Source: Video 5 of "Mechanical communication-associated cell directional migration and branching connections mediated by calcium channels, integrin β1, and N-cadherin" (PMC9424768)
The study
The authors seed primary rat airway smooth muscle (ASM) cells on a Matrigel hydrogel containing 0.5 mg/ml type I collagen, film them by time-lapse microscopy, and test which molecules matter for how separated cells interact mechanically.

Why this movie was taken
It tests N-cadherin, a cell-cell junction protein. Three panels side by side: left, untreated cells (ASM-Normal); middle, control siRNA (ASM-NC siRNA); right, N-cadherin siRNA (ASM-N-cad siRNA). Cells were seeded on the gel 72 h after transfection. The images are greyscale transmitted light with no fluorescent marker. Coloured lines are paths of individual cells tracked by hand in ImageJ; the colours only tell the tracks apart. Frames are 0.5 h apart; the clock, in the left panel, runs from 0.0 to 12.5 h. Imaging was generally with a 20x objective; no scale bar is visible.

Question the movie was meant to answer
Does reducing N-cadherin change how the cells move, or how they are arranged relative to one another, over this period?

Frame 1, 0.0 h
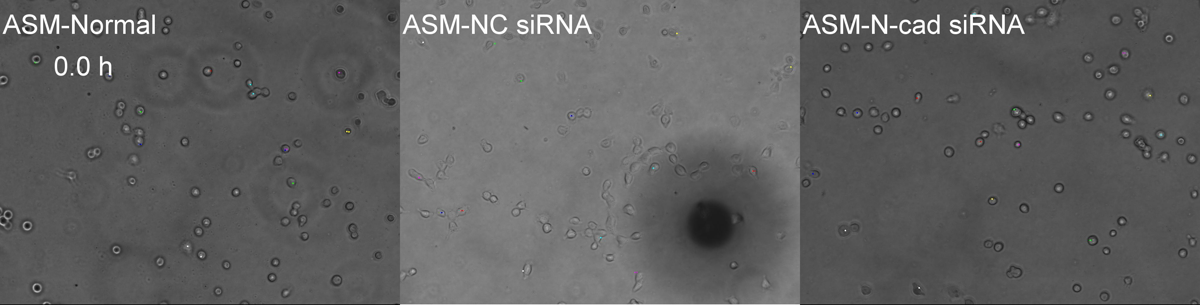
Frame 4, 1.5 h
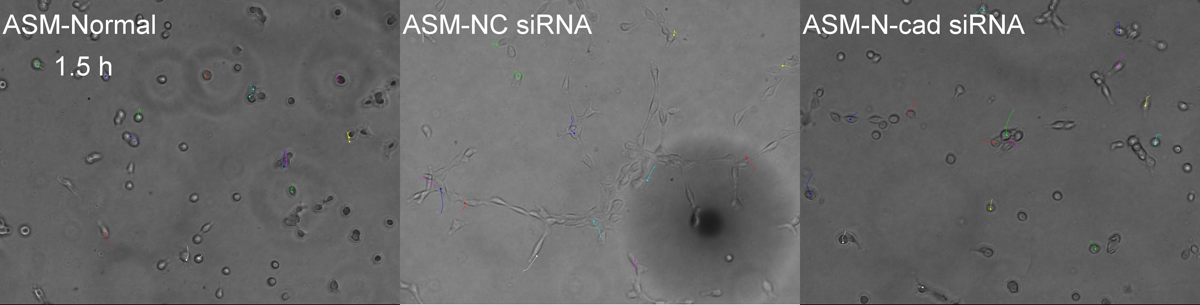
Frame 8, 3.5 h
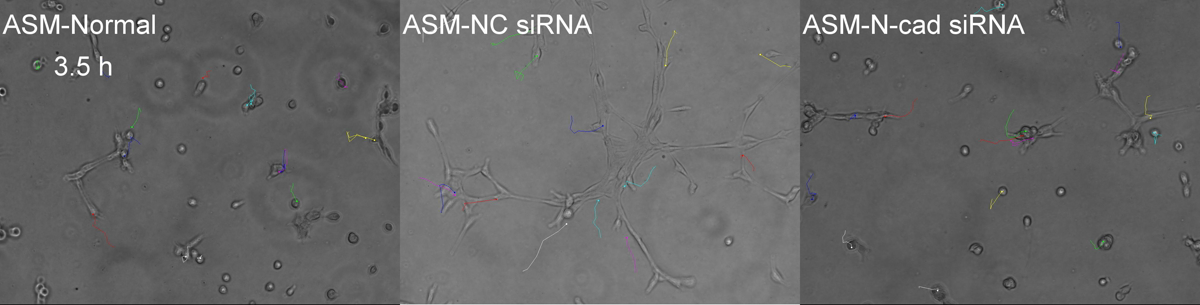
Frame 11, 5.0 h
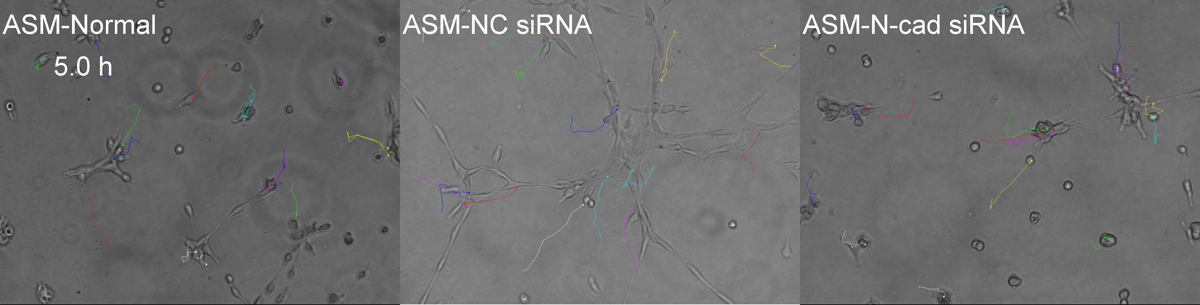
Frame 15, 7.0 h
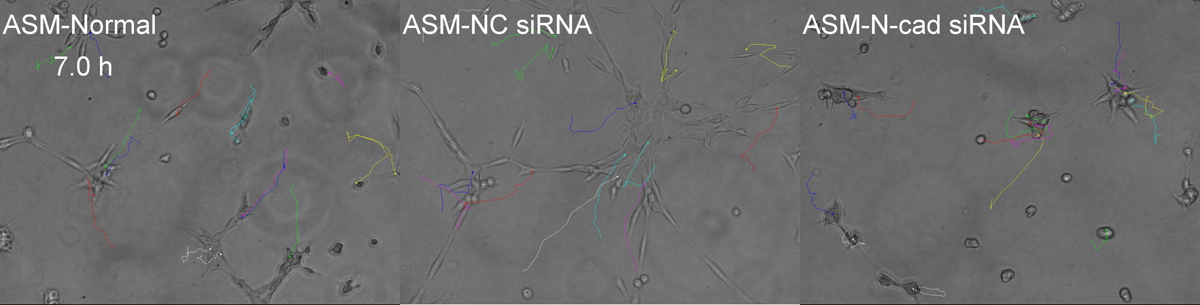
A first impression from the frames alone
Passive objects travel with the network, so part of the cell tracks may be gel (or field) displacement. Seen: a tiny dark speck and a round, unspread cell, with no obvious strand joining the round cell to the network, both move a long way toward the hub side over 12.5 h. By eye their net displacements are similar, roughly 0.4 of the close-up width, first straight toward the hub side and later also sideways. Tracked cells below the hub run broadly the same way, the longest going about twice as far. The dark body and its faint remnant stay in place. Established: contracting cells can drag collagen-containing gel over many cell lengths. Inference: the speck is an accidental bead, and a large share of the apparent migration toward the hub could be the cells' substrate moving. The near-parallel motion of the two objects also fits stage drift, and the fixed remnant could sit outside the gel. The notes mention gel contraction but did not use this marker.

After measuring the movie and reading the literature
Gel specks move unevenly, mostly toward cell hub
In one field, four of five passive objects (three specks and a round cell) moved closer to the cell hub over 12.5 hours while a fourth speck moved away, so the gel was probably being pulled by the cells and some of the tracked cell movement may be cells riding on it.

Airway smooth muscle cells on a soft gel gather into hubs, and the paper tracks this as directed migration. Does the ground under the cells move too? In the one control-siRNA field, probably yes; how much this adds to the cell tracks could not be established. That would need beads beside cells, and my attempt to predict gel motion from sparse specks failed its own check, with errors up to about 76 px.

The observation holds. The speck below the hub travels 74 px (about 145 um) and the unspread round cell 69 px. Two near-parallel objects cannot separate gel flow from drift, so I found three further specks to the left, above and upper right. All five objects move, but unequally. Four of five approach the hub and one recedes. Removing a common shift leaves 41 px, against about 0.9 px of tracking noise. A blurred dark body stays within about 3 px. Drift alone cannot change distances between specks; uneven pulling on the gel can. That contraction is the cause, and that the specks are bound to the gel, is inferred.

Other movies give partial support. Specks move by place-dependent amounts in Video1 Matrigel and Video3. With cytochalasin D, three of three share one vector, as a dish shift would give; one speck on glass is nearly still. Video4 is weak. In this movie's N-cadherin panel, motion is mostly shared early and late, but uneven at f8-16, when the speck nearest the left cluster moves 38 px and six others 14 px or less in x. Common shifts there and in the Normal panel show that drift contributes.

Cells also crawl. The longest track is 2.4 times the speck's, and a cell 33 px from that speck went a different way early. Interpolated gel motion amounts to 0.22-0.74 of net displacement in seven of seven cells over the whole movie, but exceeds 0.2 in only four of seven over the first 3.5 h. 'Part of the tracks may be gel displacement' is reasonable; 'a large share' is not shown.

The paper tracks cells by hand and describes no correction, while mentioning contraction of cell groups. The effect is known: Pakshir et al. measured and subtracted passive dragging, and beads gather under networks on Matrigel. This is a new case of a known kind and a caution for this assay. Whether the N-cadherin conclusion would change is untested.

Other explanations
1. Stage, dish or camera drift. For: shared rightward motion; common shifts in other panels. Against: residuals of 10-41 px against noise of about 0.9 px; a single translation cannot change distances between specks. As sole cause <3%; as a contributor about 50%. The dark body may be in the optics or on the lid, so its stillness is weaker evidence than the unequal motion.
2. Specks are cell pieces or are pulled directly by processes. For: the named speck touches strands after about f10. Against: it had already moved 38 px by f8; 3 of 5 objects stay in open background. About 7%.
3. Loose debris or medium flow. Against: slow, smooth, place-dependent motion. Not directly excluded, since binding to gel was not tested. About 5%.
4. The cell tracks are crawling only. For: the longest track is 175 px against 74 px; a cell 33 px from the named speck moved (-30,+18) while the speck moved (-12,-36) over f1-8. Active crawling is therefore real. Crawling with negligible gel contribution: about 20%.

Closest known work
Nearest: PMC6478854 (opened at keyword passages; cited by the source paper). Beads on collagen are passively dragged by myofibroblasts; macrophages moved 2.7 times faster than beads, and later tracks were corrected for dragging. Same: the effect and the correction. Differs: macrophages attracted by other cells, collagen, real marker beads.
PMC6327038 (opened at passages): microspheres in Matrigel are recruited beneath forming endothelial networks, and crosslinking suppresses this. Same: gel recruitment during network assembly. Differs: endothelial cells.
PMC11118126 (opened by keyword): later paper with the same assay; no bead test found with the words searched.
PMC10797481: not opened, abstract start only.
From memory, untested: the authors' 2020 paper used bead tracking.
Left as new: only that unlabelled debris in these published movies shows the effect, and that these tracks were apparently not corrected for it.

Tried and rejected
- My earlier statement that N-cadherin specks move both ways is withdrawn: they moved largely together at f1-8 (mean -1,+7; spread 4.3) and rightward at f16-23 (5 of 5, spread 5.8). Only f8-16 is clearly uneven (spread 14.6).
- Normal panel: 2 tracers, one staying within about 6 px over f1-15, the other moving (+4,+16); rings also shift and match poorly. It neither supports nor refutes strongly.
- Affine field: R2 0.84 f1-26 but 0.47 f15-26, and poor leave-one-out prediction.
- A looser-length search for more tracers gave only fragments; a speck at (126,128) was lost after f1.
- Automatic dot reading failed; cell positions were read by eye from a check (about 3 px), and identity of the two crossing cyan tracks is inferred.
- Group comparison of corrected speeds not attempted: 2, 5 and 8 tracers are too few.

